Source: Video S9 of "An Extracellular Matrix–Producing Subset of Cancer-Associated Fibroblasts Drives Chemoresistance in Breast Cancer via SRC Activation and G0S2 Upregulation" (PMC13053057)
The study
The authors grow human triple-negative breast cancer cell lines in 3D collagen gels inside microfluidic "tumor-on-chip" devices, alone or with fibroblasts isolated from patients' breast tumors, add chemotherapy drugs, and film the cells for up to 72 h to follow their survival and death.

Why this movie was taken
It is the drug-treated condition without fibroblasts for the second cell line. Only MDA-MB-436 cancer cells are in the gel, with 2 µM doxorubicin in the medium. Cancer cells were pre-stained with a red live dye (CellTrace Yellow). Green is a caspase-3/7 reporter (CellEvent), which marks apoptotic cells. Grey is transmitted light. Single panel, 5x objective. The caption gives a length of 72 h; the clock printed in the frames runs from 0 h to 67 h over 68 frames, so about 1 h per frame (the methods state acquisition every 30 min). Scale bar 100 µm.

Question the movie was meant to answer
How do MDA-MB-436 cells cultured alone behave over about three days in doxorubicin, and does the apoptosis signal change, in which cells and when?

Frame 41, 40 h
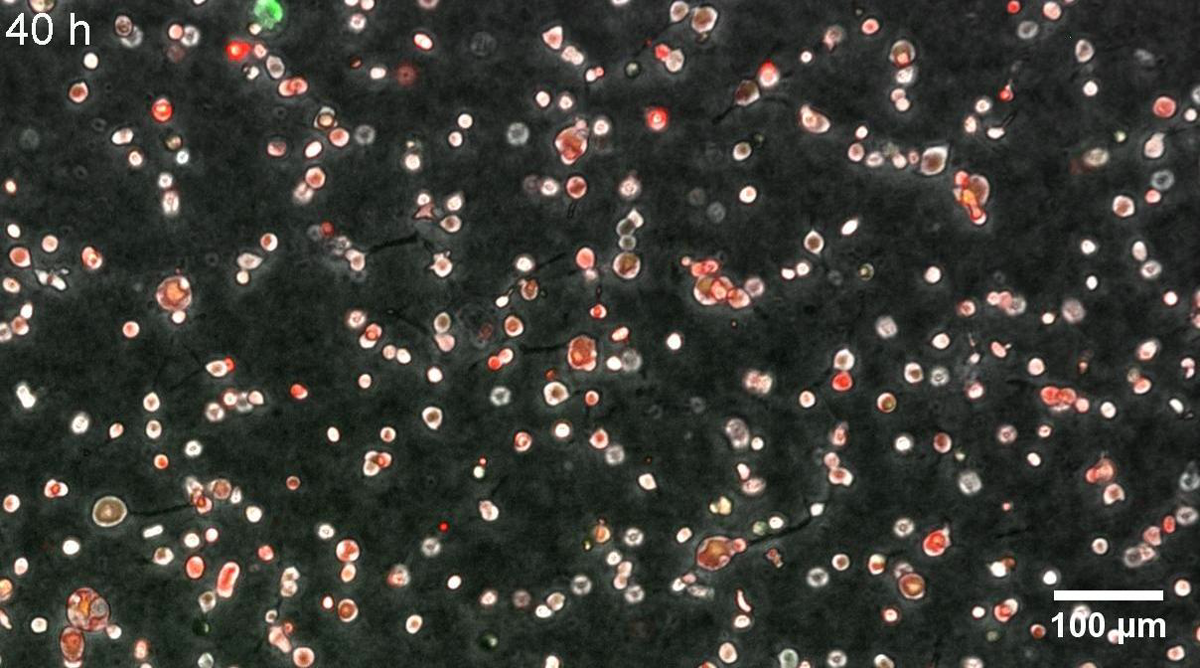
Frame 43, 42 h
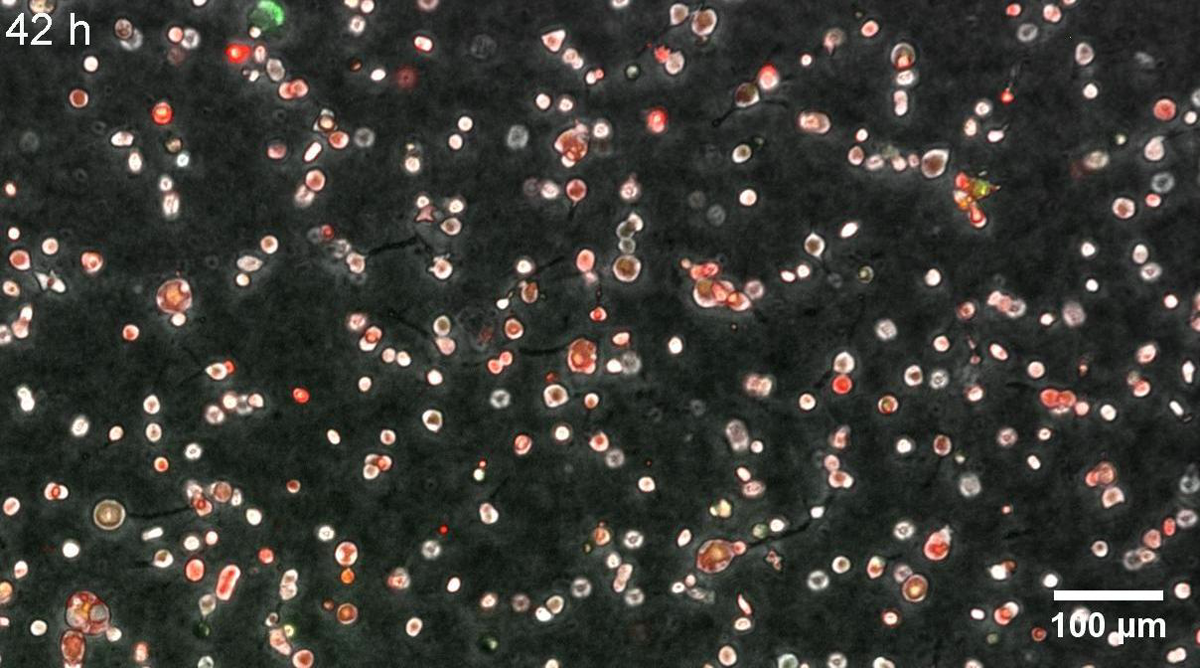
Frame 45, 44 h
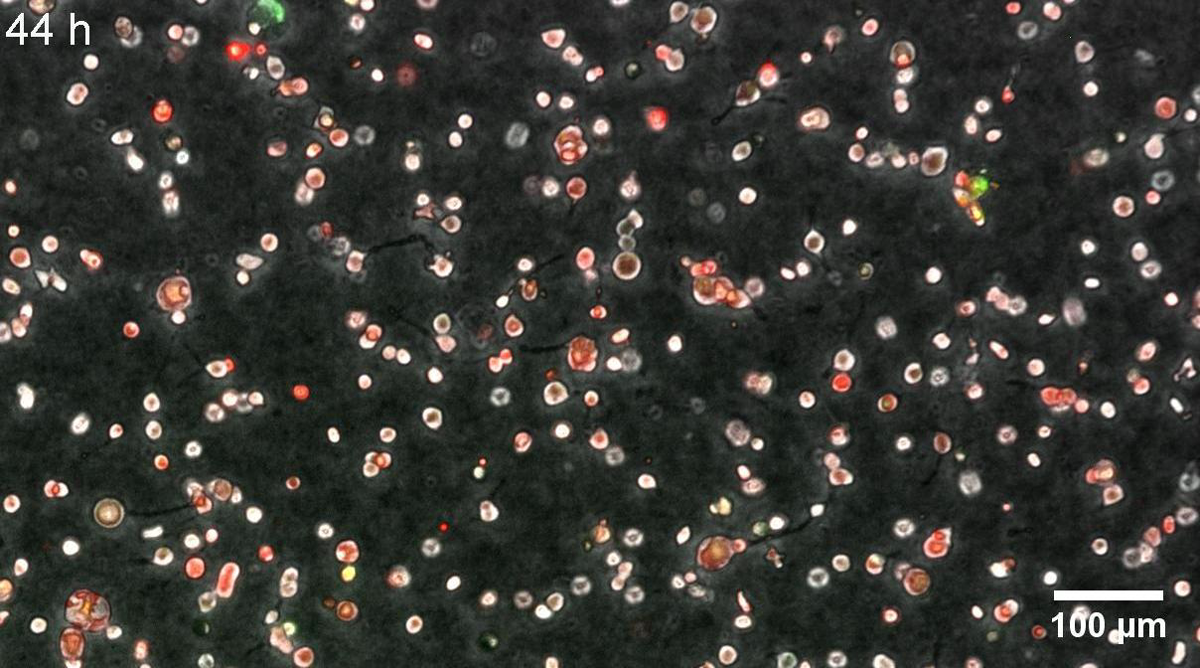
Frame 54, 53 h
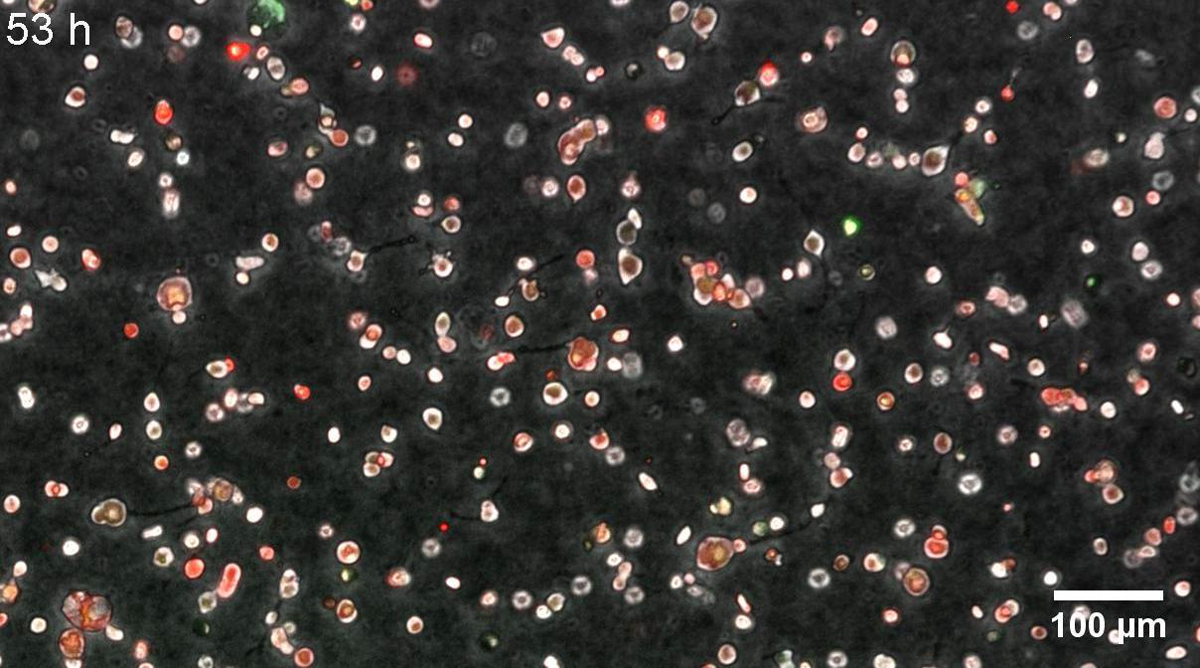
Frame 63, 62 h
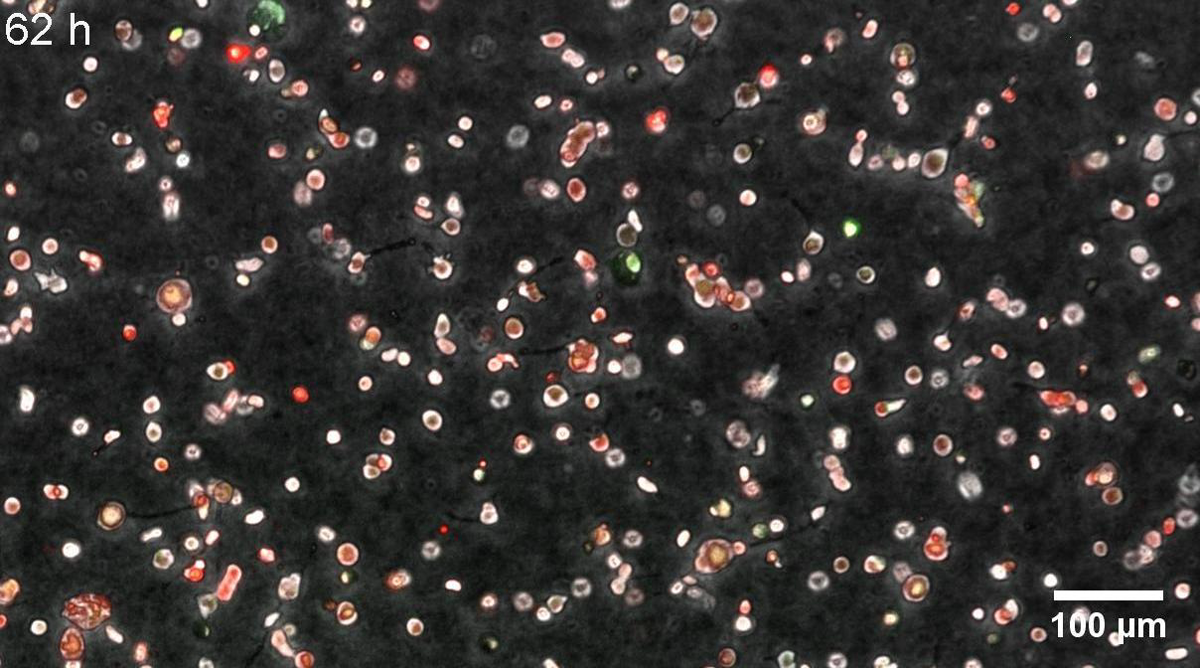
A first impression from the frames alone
A long-lived mixed-signal cell seems to become refractile and elongated again while keeping caspase reporter. Seen: the cell is round and refractile until about 33 h. A one-sided mixed signal appears by 34-38 h. From 40 to 57 h it is a smaller, dull, mixed-signal body without a bright rim. From 59 h the same place holds an elongated body with a CellTrace-rich end, a reporter patch and a bright refractile tail, and its shape keeps changing to 67 h. Every other cell that lost its rim and gained reporter stayed compact, faded or became a ghost. Inference: the cell may have survived sublethal caspase activity (recovery similar to anastasis), or a living neighbour may have arrived and engulfed or crawled over a corpse. Overlap in depth is the main ordinary explanation. Recovery after caspase activation would matter for drug tolerance, and engulfment would mean cancer cells clear their own dead. The notes describe neither.

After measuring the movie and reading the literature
A dulled, faintly green cell brightens and elongates
In doxorubicin, one breast cancer cell went dull for most of 17 hours while carrying a weak, slowly rising green signal, then turned bright and elongated; six other cells dulled and brightened with little green, so it most likely never started to die rather than coming back from death.

What cannot be tested comes first: with this compressed composite there is no viability dye, z-stack, lineage reporter or follow-up past 67 h, so survival rests on shape alone and the source of the green is unknown.

The cell the reader picked is real, about 74 µm right of the small cell that turns green at 56-57 h. It is round and bright until about frame 40, smaller and mostly dull in frames 41-57, then from frame 59 bright, elongated and changing shape. That stands.

The description behind the "recovery" idea does not. First, green does not switch on at 34-38 h but creeps up from about frame 15. Its largest 2 h rise, 5.0 units, is the slowest of 20 tracks that gain green. All 11 slow risers are intact bodies at frame 68; the 9 fast ones end, by eye, green, shrunken or broken (three of these at frame edges or in a clump). Second, the dull phase is not a corpse at rest: bright crescents come and go, an internal body moves, and the tail grows out of the crescent of frames 57-58. No other cell enters in plane. Third, dulling is not a sign of death by itself: 10 of 294 tracks lose and regain at least 60 grey units. Besides the target, 6 are green-poor and intact at the end, and 2 of those elongate; 3 are deaths or an edge artefact. Bright phase pixels clip and hide fluorescence, so a cell looks more "mixed" when it dulls.

The most economical account, about 65%, is one living cell with a weak slow green signal that contracted, then extended. Several results go against certainty. Its green is high for its area (3 of 46 within 200 px as high or higher, itself included). One cell re-brightened and then died, one slowly browning cell later burst, and red-dye loss overlaps between slow and fast risers. The co-culture with the same drug shows no population ramp, which argues against drug fluorescence alone, though display scaling may differ. The two coloured halves from frame 1 and the inner ring keep an old internal body as a fair rival.

The full sequence was found in 0 of 3 measured movies. Fig. 2 and Fig. S2 and the passages read give population apoptosis and survival, and stills. Recovery after caspase activation is documented in doxorubicin-treated breast cancer cells after wash-out (PMC10290709), and slow caspase activity compatible with survival in HeLa (PMC9942801). This one ambiguous cell adds little.

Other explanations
(a) Sublethal caspase activity with recovery (anastasis-like): for, green above most neighbours, then bright and elongated; against, no burst, blebbing or fragmentation seen, and 6 green-poor cells dull and brighten too. About 12%.
(b) Cell holding an internal body or engulfed remnant from the start (cell-in-cell or vacuole): for, two coloured halves at frame 1, circle within a circle at frames 43-53, separate red and green domains late; against, the ring may be a nucleus or phase optics at 5x, and slow risers and green-poor cells show similar central discs. About 13%. Untestable without z-stack.
(c) Neighbour arriving at 57-60 h to engulf or crawl over a corpse: nothing enters in plane, the crescent is there at frames 51 and 56-58, area rises only from about 290 to 320-370 px. About 3%; arrival from directly above or below is untested.
(d) Passive distortion of a corpse: corpses can be bright, but the ones viewed stay compact. About 5%.
(e) Focus drift or splice: surrounding cells do not change together. Below 2%.

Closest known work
Nearest: PMC10290709 (opened at passages). MDA-MB-231 and BT474 with an executioner-caspase lineage reporter; after 24 h adriamycin and wash-out, green shrunken cells regain shape and proliferate. Same: breast cancer, doxorubicin, live imaging, shrunken reporter-positive cell regaining form. Differs: lineage reporter, drug removed, proliferation shown. Left as new here: at most a single cell in continuous drug and 3D collagen, with green not shown to be caspase.
PMC9942801 (opened at passages): HeLa cells survive direct caspase activation; the same total activity is compatible with survival when slow. Differs: 2D, engineered caspase.
PMC9632905 and PMC10669708 (abstracts only): engulfment by therapy-induced senescent tumour cells and the persisting vacuole; relevant to rival b.
PMC8034728 (abstract only): tumour-on-chip apoptosis mapping, method source.

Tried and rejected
Late arrival of a second cell: none seen in frames 28-68. Repeated or spliced frames, stage drift: only whole-field jitter. Green haze as sole cause: local background was subtracted and is 0-6 units, but green is higher on the left (median 19 against 10.6 on the right), so haze or depth may contribute to the general ramp. Plain doxorubicin fluorescence as sole cause: S10, same drug, shows no population ramp (median 10 to 7, against 9 to 14 in S9), although display scaling may differ. Using all 10 dull-and-brighten hits as living twins: rejected after viewing, only 6 besides the target qualify. Red-dye retention as a death test: it overlaps between slow and fast risers. A check gave no output and was redone. S2 analysis failed.

